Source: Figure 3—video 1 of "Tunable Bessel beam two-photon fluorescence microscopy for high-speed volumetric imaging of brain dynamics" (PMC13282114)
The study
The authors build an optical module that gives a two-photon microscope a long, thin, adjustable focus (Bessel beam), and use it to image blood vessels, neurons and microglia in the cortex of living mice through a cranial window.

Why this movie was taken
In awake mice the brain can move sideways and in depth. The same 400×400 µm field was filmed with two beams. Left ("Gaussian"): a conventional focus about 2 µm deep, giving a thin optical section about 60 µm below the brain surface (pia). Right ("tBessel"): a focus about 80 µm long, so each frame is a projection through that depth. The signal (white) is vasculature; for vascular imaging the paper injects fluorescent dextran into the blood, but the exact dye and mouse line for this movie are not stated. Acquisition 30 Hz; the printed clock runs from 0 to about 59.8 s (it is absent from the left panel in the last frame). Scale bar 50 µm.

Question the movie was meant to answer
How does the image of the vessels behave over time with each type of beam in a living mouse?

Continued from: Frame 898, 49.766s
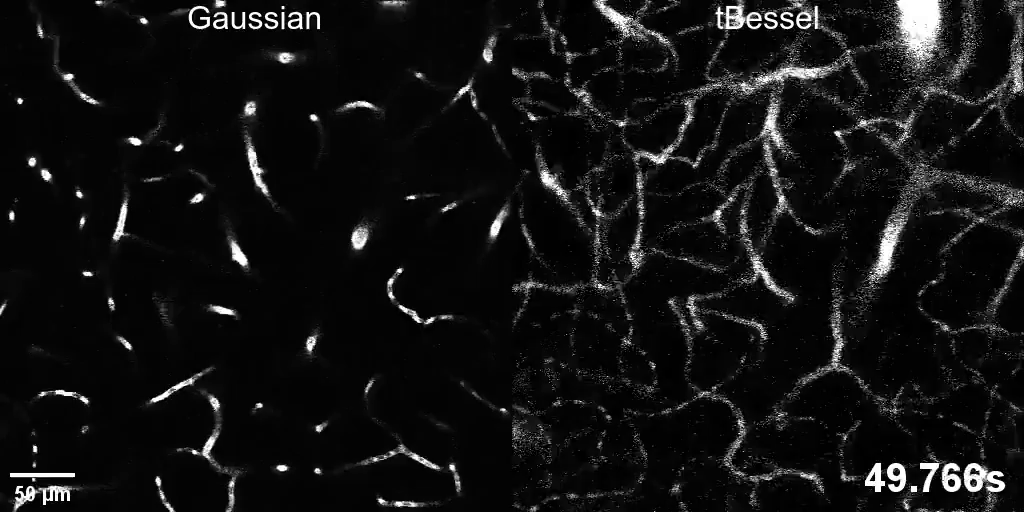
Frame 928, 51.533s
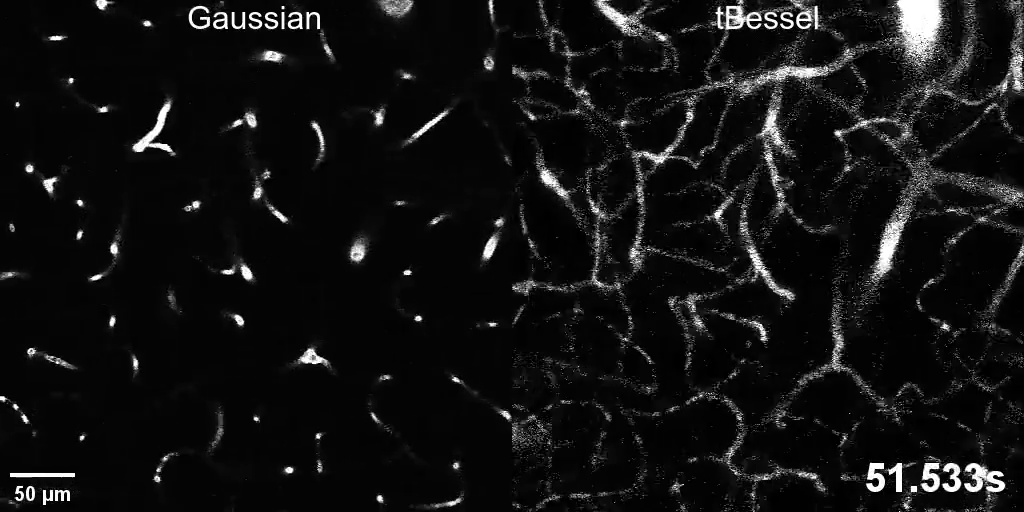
The brain swings out in depth three times during the fourth displacement and then returns to its resting level, so the 49.77 s frame caught only its start. In the thin section, winding capillaries enter and lengthen until about 50.43 s, then retreat by 50.53 s nearly to the layer seen at 49.77 s. They advance again to 50.87 s, partly retreat at 51.0 s, reach a third extreme at 51.10 s, and leave by 51.43 s. By 51.53 s the upper Y and the triangular lower branch point are back.

The same capillary layers are crossed in order and in reverse, so the motion follows much the same path each time. The wide vessel slides up to about 20 µm and its profile roughly doubles in area, as expected when an oblique vessel is cut nearer a junction. A faint band beside it at the extremes matches its side branch in the projection, suggesting that the section approaches that junction.

The extremes lie about 0.4 and 0.2 s apart, so the driving movement is fast and irregular; stepping or struggling is likely, though behaviour is unrecorded. The projected network keeps its branches and moves by less than about 1 µm.

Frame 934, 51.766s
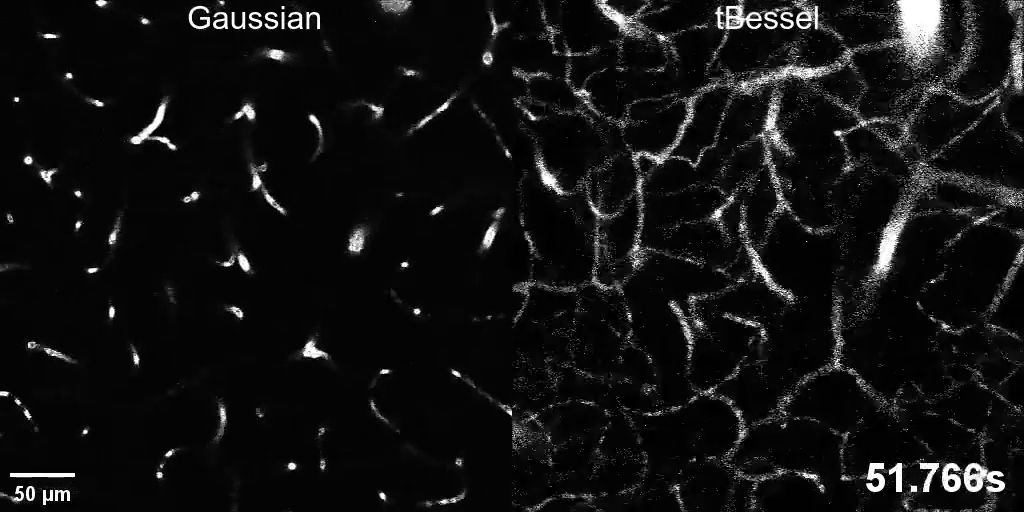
The brain has not come fully to rest after the fourth displacement; it makes one much smaller swing in depth. In the thin section, the lower branch point narrows toward its stem by 51.67 s, then regains short arms by 51.77 s. Over the same frames, the central vessel's separate profiles join and partly loosen again. The upper Y stays joined throughout, so this shift is probably only a few micrometres. Many vessels also slip together by about 5-8 µm sideways. A damped elastic rebound would explain the smaller amplitude, though continued stepping or breathing could too.

The projected network stays in place to within half a micrometre. Between 51.67 and 51.77 s the left arm of a small fork near the centre brightens along its length while a gap crosses the capillary joining it, and the neighbouring trunks do not change course. Similar flicker in these thin vessels recurs through the recording while everything is still. It is probably red cells and plasma passing through single capillaries, rather than movement or a change in vascular tone.

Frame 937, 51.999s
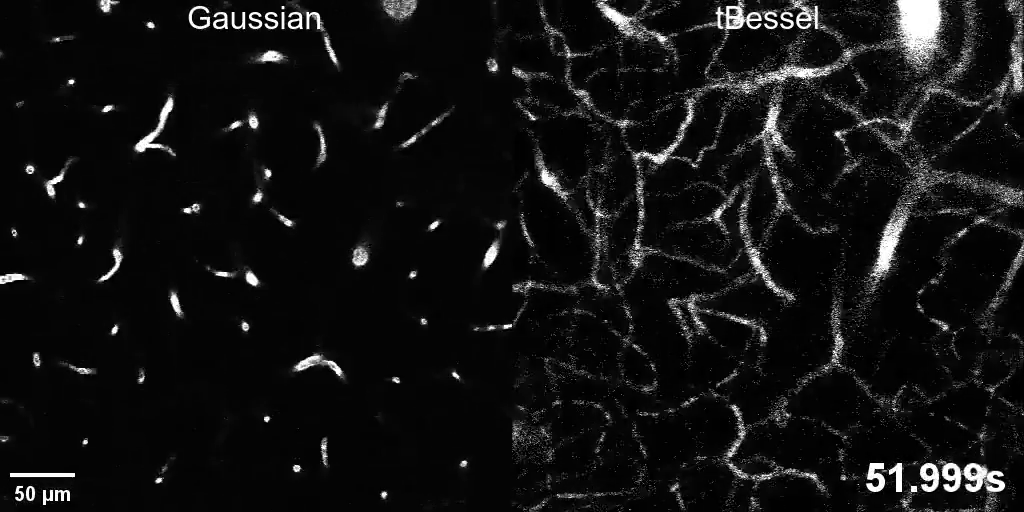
The brain swings through its resting depth and out the other side, so the decaying rebound I suggested at 51.77 s was premature. In the thin section, the upper Y splits into separate dots and the lower branch point shrinks to its stem by 51.87 s, while winding capillaries enter below, much as in the large excursions. By 52.00 s the Y has rejoined, but the lower fork has passed its resting junction and become an arch made of its two arms, so the tissue now lies on the opposite side of rest. The first bout of movement showed the same overshoot after its first two excursions.

Swings this large, reversing in about 0.1 s, probably mean the body is still driving the motion, through stepping or struggling, though recoil could contribute to the overshoot. The wide vessel passes from about 9 µm on one side of its resting place to about 6 µm on the other, as an oblique vessel would.

The projected network does not move and keeps its main branches. The left arm of the small fork near the centre has lost its brief brightness, as expected if a stretch of plasma has passed.

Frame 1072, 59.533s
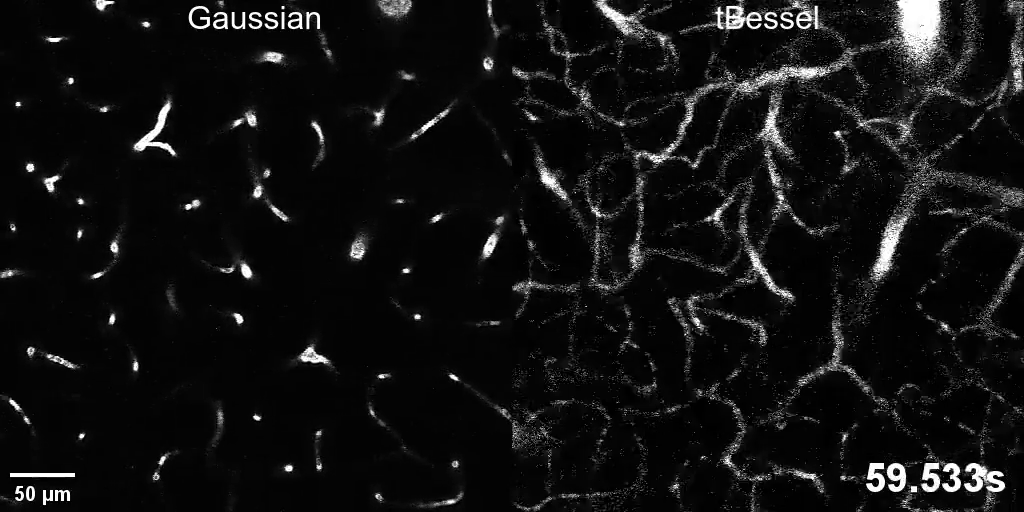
The brain relaxes from its overshoot back to its resting depth, with only one small, brief swing near 54.3 s. In the thin section, the fork's arms stay apart until about 52.4 s and close within half a second into an arch. They then converge more slowly on a triangular branch point by about 54.7-55.8 s. Meanwhile the short capillary left of centre fades and the sinuous one near the bottom re-enters. Little changes afterward, and the upper Y stays joined with little sideways slip.

A similar arch-to-junction creep over a few seconds followed the first bout of movement, after about 8.2 s. Its recurrence, ending near the same depth, favours viscoelastic recovery of the tissue over focus drift, although a slow posture change remains possible.

In the projection, the wide vessel and its connected branches widen again, from about 12 µm near 51 s to 13.3 µm at 56.7 s, then narrow to about 11.6 µm at 58.9 s, while other vessels keep their calibre. Nothing suggests remodelling or lasting constriction: the vessels persist, the section changes depth, and one tree, probably arteriolar, cycles slowly in calibre.

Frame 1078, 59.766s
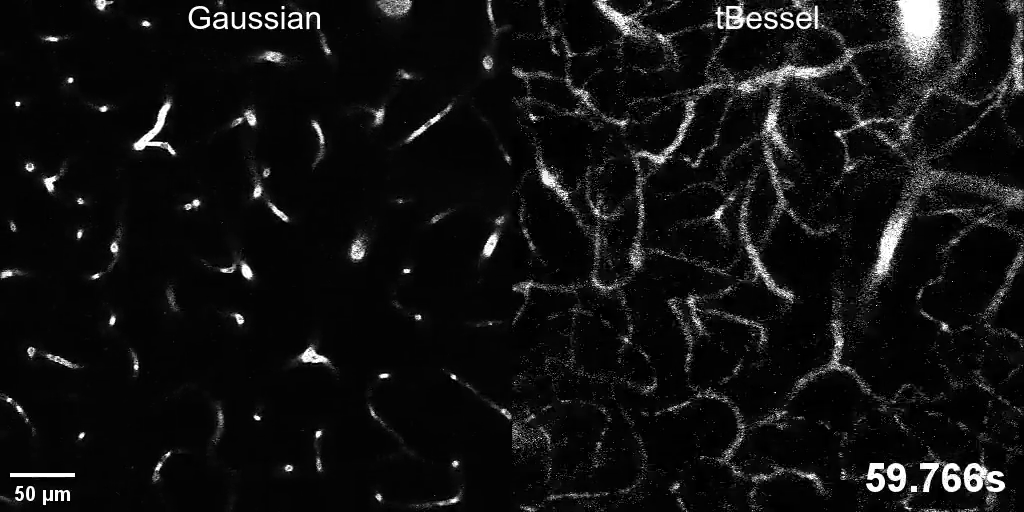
The brain holds its resting depth as the movie ends. In the thin section, the upper Y, the triangular lower branch point and the sinuous capillary near the bottom stay in place with no measurable slip. Small lumens still change in these fixed vessels: a dot near the bottom becomes a dark-centred ring, and beads shift along some capillaries, probably as red cells displace dyed plasma.

The projected network is also still, to within about half a micrometre. Beside the wide vessel, thin capillaries gain and lose continuity over about 0.2 s while the trunks keep their courses. The beaded vessels there flicker in this way through the preceding second and earlier in the recording, so plasma refilling the gaps between red cells is a sufficient explanation and no depth shift is needed. The wide vessel, near the narrow end of its slow cycle, is just beginning to widen again. Nothing suggests remodelling or sustained constriction.

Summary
The blood vessels of this mouse's cortex form a continuous network that brain movement carries through the focus. The thin section crosses that network as capillary dots and segments, and a lower fork acts as a depth gauge as the section cuts its arms, junction or stem.

On the Gaussian clock, the tissue jumped in depth between 4.89 and 4.98 s. It then swung repeatedly to both sides of its starting level until about 8.2 s, with sideways jolts up to about 20 µm, and crept back over several seconds. A third jump at 18.4-18.6 s had mostly recoiled by 18.9 s. Brief swings came at 14.7 s, from 22.3 to 24.3 s, and at 28.9, 33 and 35.9 s. On the right-hand clock, a last violent bout ran from 49.7 to 52 s, with three outward extremes and an overshoot, and recovery was nearly complete by 55.8 s. Body movement and soft-tissue recoil are probable causes, but behaviour was not recorded.

The projection shows a second process: the wide vessel, its side branch and the lower fork slowly widen and narrow together, about 11.5-14.3 µm in the wide vessel and with a main period near 8 s, while neighbouring vessels do not follow. This is probably vasomotion of one arteriolar tree. The vessel layout persisted, with no remodelling or sustained constriction.

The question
This movie answers the question partly. With the Gaussian beam, depth motion exchanges or reshapes capillary profiles: 5.10 versus 5.58 s, 18.39 versus 18.60 s, and 49.77-52.00 s on the right-hand clock show this best. With tBessel, the main branches remain recognisable throughout. It records its own sideways jolts, about 5 µm at 11.3 s and 6 µm at 36.7 s, and it keeps vessels in view long enough to show their slow changes in calibre. It does not remove sideways motion or scan distortion.

The comparison falls short because the panels do not share their movements: when the Gaussian field jolts about 20 µm at 5.79 s, the projection moves less than 0.3 µm. They were probably recorded separately, so the long focus was not tested against those same excursions. Its tolerance of axial shifts of several micrometres is known from other work (PMC7693336). The clocks differ by a constant factor, as 30 ms against 33.3 ms per frame would give. True axial displacement was not measured.

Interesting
1. One vessel tree oscillates alone. Wide-vessel peaks near 9.5, 16, 25, 30, 40, 45 and 57 s on the right-hand clock involve the wide vessel and its connected branches. I am confident of the selective change, moderately confident that it is arteriolar vasomotion (similar oscillations near 0.1 Hz occur in awake mouse cortex, PMC7693336). A smooth-muscle marker and flow measurement would test it.

2. Each bout of movement leaves the tissue at a slightly different resting depth, with small steps after 8, 18, 24 and 36 s (Gaussian clock). This could reflect posture or viscoelastic relaxation. Confidence is high in the steps, low in their cause. Body video with a fixed reference would test it.

3. Capillary bead patterns change while vessels hold still, notably around 32.4 s (Gaussian clock) and at 51.77 and 59.77 s (right-hand clock), probably through red cells displacing plasma dye. Confidence is moderate that cells pass, low for any change in flow. Line scans with labelled red cells could test whether flux changes with movement.

